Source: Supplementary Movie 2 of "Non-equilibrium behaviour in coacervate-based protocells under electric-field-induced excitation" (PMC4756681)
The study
The authors make membrane-free droplets (coacervates, used as simple protocell models) by mixing positively charged polylysine with short, negatively charged single-stranded DNA (21 nt) in phosphate buffer. They form the droplets in a glass microfluidic channel, replace the remaining polymer solution with buffer, apply an electric field along the channel and film the droplets. There are no living cells.

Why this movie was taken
It is one of a series in which similar droplets are exposed to fields of different strength (10 to 100 V/cm); here the field is 30 V/cm. Polylysine carries FITC (green) and the DNA carries Cy5 (red), so droplet material containing both looks yellow in the overlay. The fluorescence is combined with a grey optical image showing the channel, about 80 µm wide and 25 µm deep, running top to bottom. Single panel, confocal. About 65 s of real time, played at 5 times real speed and 5 frames per second, so about 1 s per frame. No clock is printed; the caption does not say when the field is switched on. Scale bar 50 µm.

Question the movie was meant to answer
What, if anything, happens to the droplets' interior, size, shape and position in a field of 30 V/cm?

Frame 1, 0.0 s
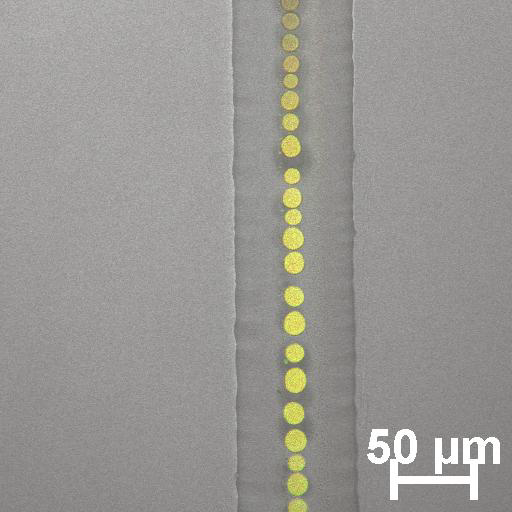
Polylysine and short single-stranded DNA have condensed into coacervate droplets, dense polymer-rich liquids held together by attraction between the positive peptide and negative DNA, with release of small counterions probably helping. No membrane encloses them; interfacial tension alone rounds them up, and the polymers can in principle rearrange inside and exchange with the surroundings. Because buffer has replaced the leftover polymer solution, the droplets are no longer bathed in the mixture they formed from.

A field along the channel pulls polylysine and DNA in opposite directions, and pushes on any net charge at the droplet surface. The experiment asks whether 30 V/cm is enough to stir, hollow out, deform or move the droplets, or whether polymer cohesion resists it.

For now the droplets look intact and at rest in shape: about twenty nearly circular bodies, roughly 9–13 µm across, sit in single file near the channel's midline. FITC-polylysine and Cy5-DNA overlap throughout each one, with no visible vacuoles or separated zones beyond fine grain. Close neighbours remain separate, with no fusion in progress. The dimmer droplets at one end may reflect uneven illumination or focus rather than composition. One frame cannot show whether the field is already on.

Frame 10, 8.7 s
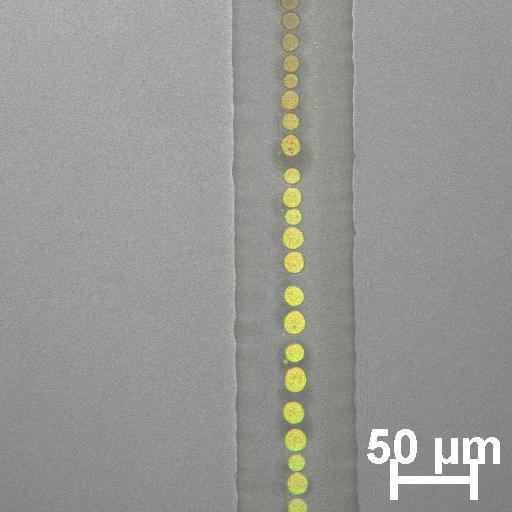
The field has very probably come on. At about 3 s the two polymers shift apart slightly and together in every measurable droplet: FITC-polylysine becomes relatively richer on the side facing the brighter end of the row, and Cy5-DNA on the opposite side. The step takes only a second or two, raises the end-to-end polylysine/DNA ratio by about 10%, and then holds. A fixed colour offset could not switch on like this. The polarity suggests the cathode lies toward the brighter end, with polylysine drawn that way and DNA the other way while their pairing limits the separation.

One interior then opens: the largest droplet beside the widest gap in the upper row shows hints of dark spots from about 5 s and clear ones by 7–9 s, low in both dyes. They probably are vacuoles, dilute solution separating inside the polymer liquid as the field strains its ion pairs. Faint specks in two or three other large droplets are probably the same process starting. Exchange with polymer-free buffer is a weaker explanation, because what appears to be the same row, filmed at 10 V/cm for about 20 s, opens no pockets.

Outlines, sizes and spacing are essentially unchanged, so interfacial tension and probably glass contact hold the droplets against electrical drag.

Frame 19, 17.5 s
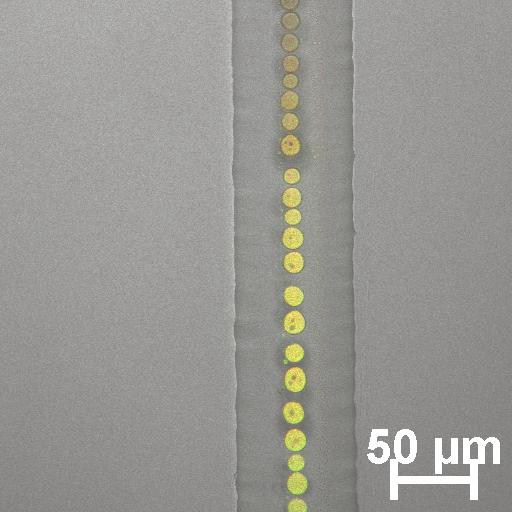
Vacuole formation has spread from one droplet to most of the larger ones. At least four more now hold distinct pockets low in both FITC-polylysine and Cy5-DNA, clearest from about 13 s onward, and the faint specks suspected earlier in large droplets were probably their beginnings. Because both polymers are missing, the pockets are probably dilute solution rather than zones of one separated polymer.

The pockets are mobile. In the first droplet to respond, a larger vacuole sits toward one edge at about 13.6 s and is gone a second later, while others remain nearer the centre. It may have been expelled into the buffer, or drifted out of focus or merged.

The smaller droplets stay nearly uniform, perhaps because water escapes over their short radius before it collects; in enzyme-digested DNA droplets, too, it is certain larger ones that vacuolate (PMC10275875). Outlines and positions barely change, so the field is rearranging the interior without overcoming interfacial tension. The slight polylysine/DNA separation along the channel holds steady at the level reached at 3–4 s. The polymers therefore reach a balance between electrical pull and mutual attraction almost at once, while vacuoles take many seconds more to collect.

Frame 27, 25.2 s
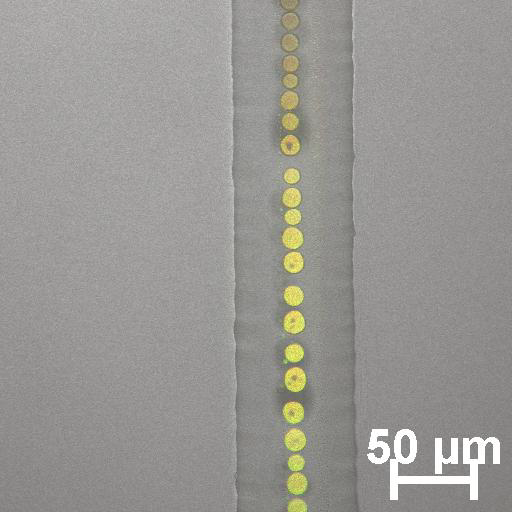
The vacuoles are now coarsening and, in places, emptying. In the first droplet to respond, several small pockets low in both FITC-polylysine and Cy5-DNA are present until about 20 s, gather into a closer group by 21–23 s, and are replaced by one larger central pocket by about 24 s. This fits liquid pockets meeting and fusing inside a still-fluid polymer phase, with interfacial tension favouring one larger vacuole.

Another large droplet farther down loses the bigger of its two pockets, the one nearest its edge, between 24.3 and 25.2 s. The remaining pocket does not grow, so expulsion into the buffer is more likely than merger. Faint specks in a few other large droplets weaken, partly perhaps from a focus change; formation and loss probably compete.

Meanwhile, two dark, out-of-focus bodies, probably droplets above or below the imaged plane, are migrating along the channel. They creep from the first seconds, then from about 20 s advance several micrometres together, although roughly 150 µm apart, in the direction DNA has shifted. That suggests net negative charge or a shared flow. The in-focus droplets keep their sizes, outlines and positions to within about 1 µm, probably because glass contact restrains them.

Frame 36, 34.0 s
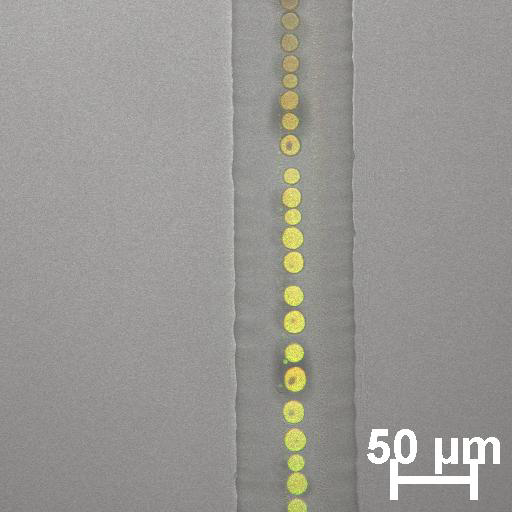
Vacuolation is now concentrating in a few droplets while others heal. The first droplet to respond keeps its single central pocket throughout, so one merged vacuole can persist for about 10 s. In the large droplet farther down, the pocket stays compact and central until about 30 s, then shifts off-centre and by 33–34 s covers nearly twice its former area in the section and is elongated, perhaps because a smaller pocket is joining it.

Elsewhere loss outpaces formation. The neighbour that has just lost its larger pocket keeps only a small one, and pockets in two others fade to faint smudges. Dilute solution has probably escaped or been reabsorbed as polylysine and DNA close the gap, although pockets drifting out of the optical section would look similar.

The out-of-focus bodies pause near 28–32 s and then surge together again, one of them crossing the enlarged-vacuole droplet. That droplet shows slightly less FITC-polylysine relative to Cy5-DNA at the same moment, so I would not call this polylysine loss. The in-focus droplets hold their sizes and outlines and stay put to within about 1 µm: the same field that carries the out-of-focus bodies rearranges these interiors without dragging the droplets along.

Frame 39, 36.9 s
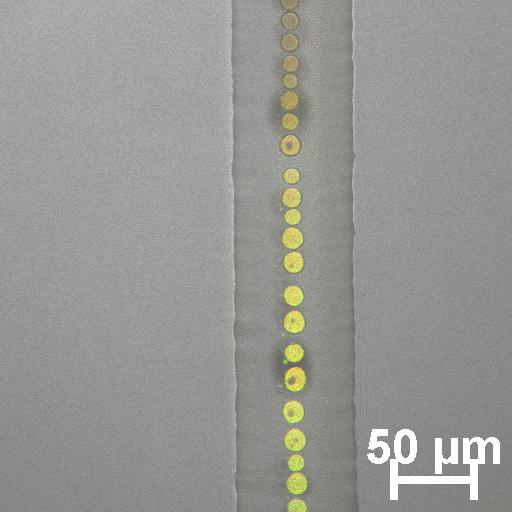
Loss of vacuoles is no longer winning: pockets are holding or becoming more distinct in several droplets. Just below the enlarged-vacuole droplet, one neighbour's pocket is darker and rounder by 36.9 s, and the next droplet down shows a clearer central speck. Dilute solution is probably still collecting inside the polymer liquid while the polylysine/DNA separation stays at its plateau, so the field is still acting. Rims of many droplets also look sharper now, so a slight focus shift could explain part of this.

The first droplet to respond keeps its single pocket. The enlarged vacuole farther down stays off-centre and as large as before; it is neither draining nor closing. That droplet's FITC-polylysine signal relative to Cy5-DNA is recovering as the out-of-focus body moves off it, which argues against lasting polylysine loss.

The two out-of-focus bodies finish their surge, several more micrometres in the same direction, so free or loosely held material still migrates. Small droplets in the row remain uniform, and no in-focus droplet moves appreciably, deforms or fuses; their response is still internal.

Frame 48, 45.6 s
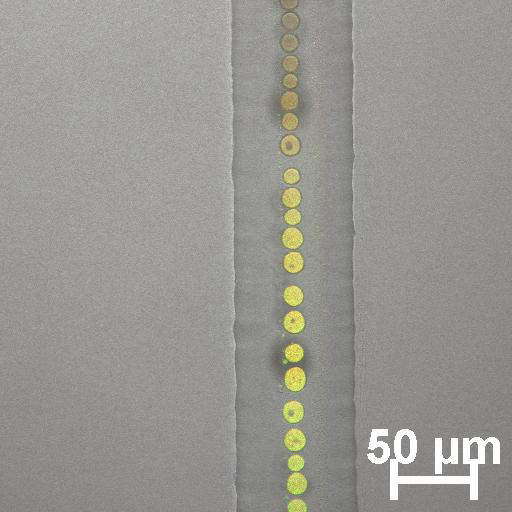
The droplet with the enlarged vacuole abruptly clears its interior, probably by expelling its dilute contents into the buffer. Its off-centre pocket, about 5 µm across, is full-sized at 36.9 s and gone one second later. FITC-polylysine and Cy5-DNA then fill the section, with at most very faint specks reappearing by 45.6 s. Slow reabsorption should have shrunk the pocket gradually, and an overall focus shift should have hidden the neighbours' pockets too. Vacuoles in other DNA liquid droplets are known to pop when they reach the surface (PMC10275875). This one could still have drifted above or below the optical section.

If it did burst out, the polymer liquid resealed within about a second, as expected for a membrane-free fluid with interfacial tension closing the breach. The pocket was only about 5% of the droplet's volume, so losing it would barely change the diameter, and none is visible.

The first droplet to respond keeps its single vacuole, and three others hold smaller ones, so droplets are not cycling in step. The field still appears to be on, because polylysine and DNA remain offset along the channel and the out-of-focus bodies creep on more slowly. In-focus droplets keep their positions and outlines.

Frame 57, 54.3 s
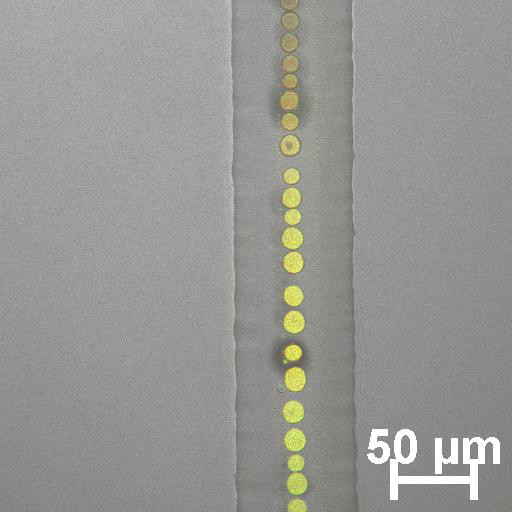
The field has very probably just been switched off, and the droplets relax. Between about 50 and 53 s the polylysine/DNA separation collapses to its starting level across the row, and the out-of-focus bodies stop migrating after covering roughly 35 µm. Without the opposing pull, the polymers remix quickly, as attraction draws them back together.

The vacuoles begin to go at the same moment. Four droplets held pockets besides the first to respond; one small pocket is almost lost by 50 s, and all four fade over the next few seconds until FITC-polylysine and Cy5-DNA fill their sections at about 54 s. This gradual, near-simultaneous fading suggests reabsorption or slow escape of dilute solution, unlike the sudden expulsion inferred earlier. The first droplet keeps its larger central vacuole, now somewhat paler; it probably drains more slowly. Brighter droplets and fainter rims show a focus change that may exaggerate the clearing.

Just before this, at about 47–49 s, the droplet beside the tiny attached body loses about a tenth of its sectional area, shifts under 1 µm sideways and stays so. One out-of-focus body has just arrived there, so it may have touched, lifted or fused with that droplet, although its optics could distort the section.

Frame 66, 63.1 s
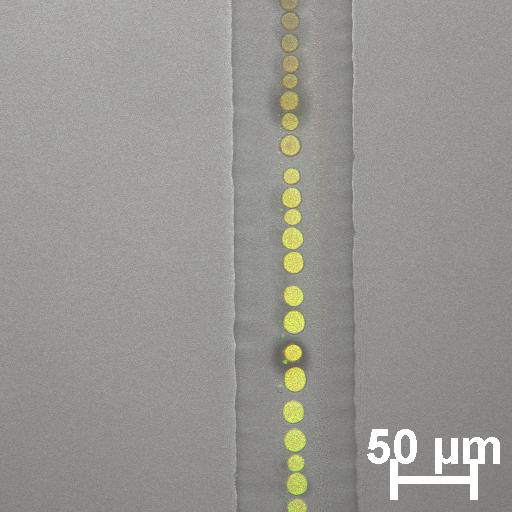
The last clear vacuole, in the first droplet to respond, is now closing as polylysine/DNA liquid fills the space. Its pocket is still visible at 56–58 s, paler by 60 s and only a faint central smudge by 62–63 s. It had persisted for about 25 s while the polymers were held apart, then faded over roughly 10 s after their separation collapsed. This fits slow reabsorption or leakage of dilute solution once the field is off, with the larger pocket taking longest. A pocket drifting out of the optical section could fade similarly.

The other droplets stay filled with both FITC-polylysine and Cy5-DNA, and no new pockets open. The polylysine/DNA offset stays at its starting level and the out-of-focus bodies stay where they stopped, so the driving force has gone rather than been matched by slow adjustment to the buffer.

Vacuolation was thus patchy, internal and largely reversible. Most in-focus droplets kept their size, roundness and position, so polymer cohesion, interfacial tension and probably glass contact withstood the field. The exceptions are the migrating out-of-focus bodies and the one droplet whose section shrank when a body reached it; it has not recovered.

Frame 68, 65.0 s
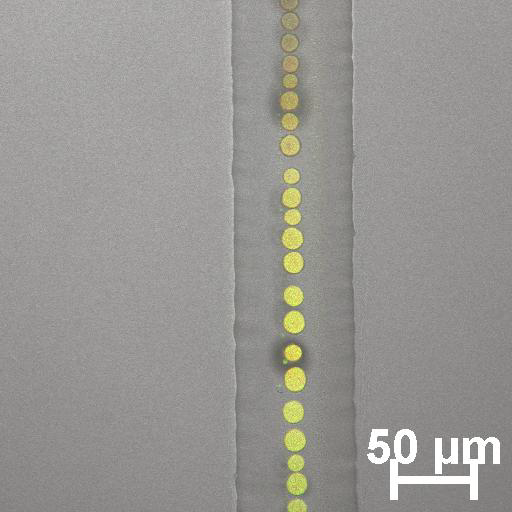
The droplets have settled, and over these last two seconds the polylysine/DNA liquid shows no new rearrangement. The first droplet to respond still carries a faint central smudge at 64 and 65 s, slightly low in signal and barely above the grain. Its vacuole has therefore almost closed, but complete closure is not recorded. The remnant could be a last small pocket of dilute solution still being reabsorbed, or a pocket lying partly outside the optical section.

All the other droplets stay filled with both FITC-polylysine and Cy5-DNA, and none opens a new vacuole, swells, fuses or shifts along the channel. The polymers thus end the movie condensed together in separate, round droplets, with their offset along the channel back to its starting level and the out-of-focus bodies at rest. Together these point to recovery after the field stopped rather than adjustment while it continued. What does not recover is position and one section size: the out-of-focus bodies stay where the field left them, and the droplet that one of them reached stays about 6% smaller in diameter.

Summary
Polylysine and single-stranded DNA form dense liquid droplets through opposite-charge attraction, and interfacial tension keeps them round without a membrane. At 0 s both polymers fill every droplet. At about 3 s, polylysine and DNA shift slightly apart along the channel in every measured droplet, marking field onset. Pockets low in both, probably vacuoles of dilute solution, open in one large droplet by 7–9 s and at least four more by 17.5 s. They merge (20–24 s), fade or vanish out of step; one about 5 µm across disappears within a second after 36.9 s, probably by expulsion. Two out-of-focus bodies meanwhile migrate roughly 35 µm. At about 50–53 s the polymer offset collapses, the bodies stop and the remaining vacuoles start to fade, which fits the field being switched off. The largest takes about 10 s to close, leaving a faint smudge at 65 s.

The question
At 30 V/cm the interior responds most: the larger droplets develop small, mobile, reversible vacuoles, absent at 0 s, distinct at 17.5 and 36.9 s, and nearly all gone by 54.3 and 65 s. In-focus droplets stay round and within about 1 µm of their places, and none visibly fuses with another in focus, but one loses about a tenth of its section when an out-of-focus body reaches it. Those bodies do migrate steadily along the channel. The vacuoles are very probably field-driven: they follow the polymer offset by seconds and decay with it. What appears to be the same row shows none in about 20 s at 10 V/cm, and more and larger ones at 40 V/cm, with fusion. A focus change may exaggerate the late clearing.

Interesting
Vacuoles favour large droplets: distinct pockets occur in droplets about 12–13 µm across, while those near 9–10 µm stay nearly uniform, as do some large ones. Water may escape small droplets before it collects. At 40 V/cm some smaller ones vacuolate too, so the size limit may fall with field strength. Moderate confidence; test many sizes with z-stacks.

Polylysine and DNA polarise within a second or two, long before most vacuoles appear, and relax as fast. The end-to-end ratio changes by about 10%, less at 10 V/cm. This suggests the polymers yield slightly to the opposing pull before solution separates. Good confidence in the switch, less in its mechanism; reverse the field and include two-colour reference beads.

Two out-of-focus bodies about 150 µm apart surge and pause together, moving the way DNA shifts. Net negative charge could carry them, or a shared electro-osmotic flow. Direction and synchrony are clear, the cause is not; track neutral beads beside them and refocus to identify them.

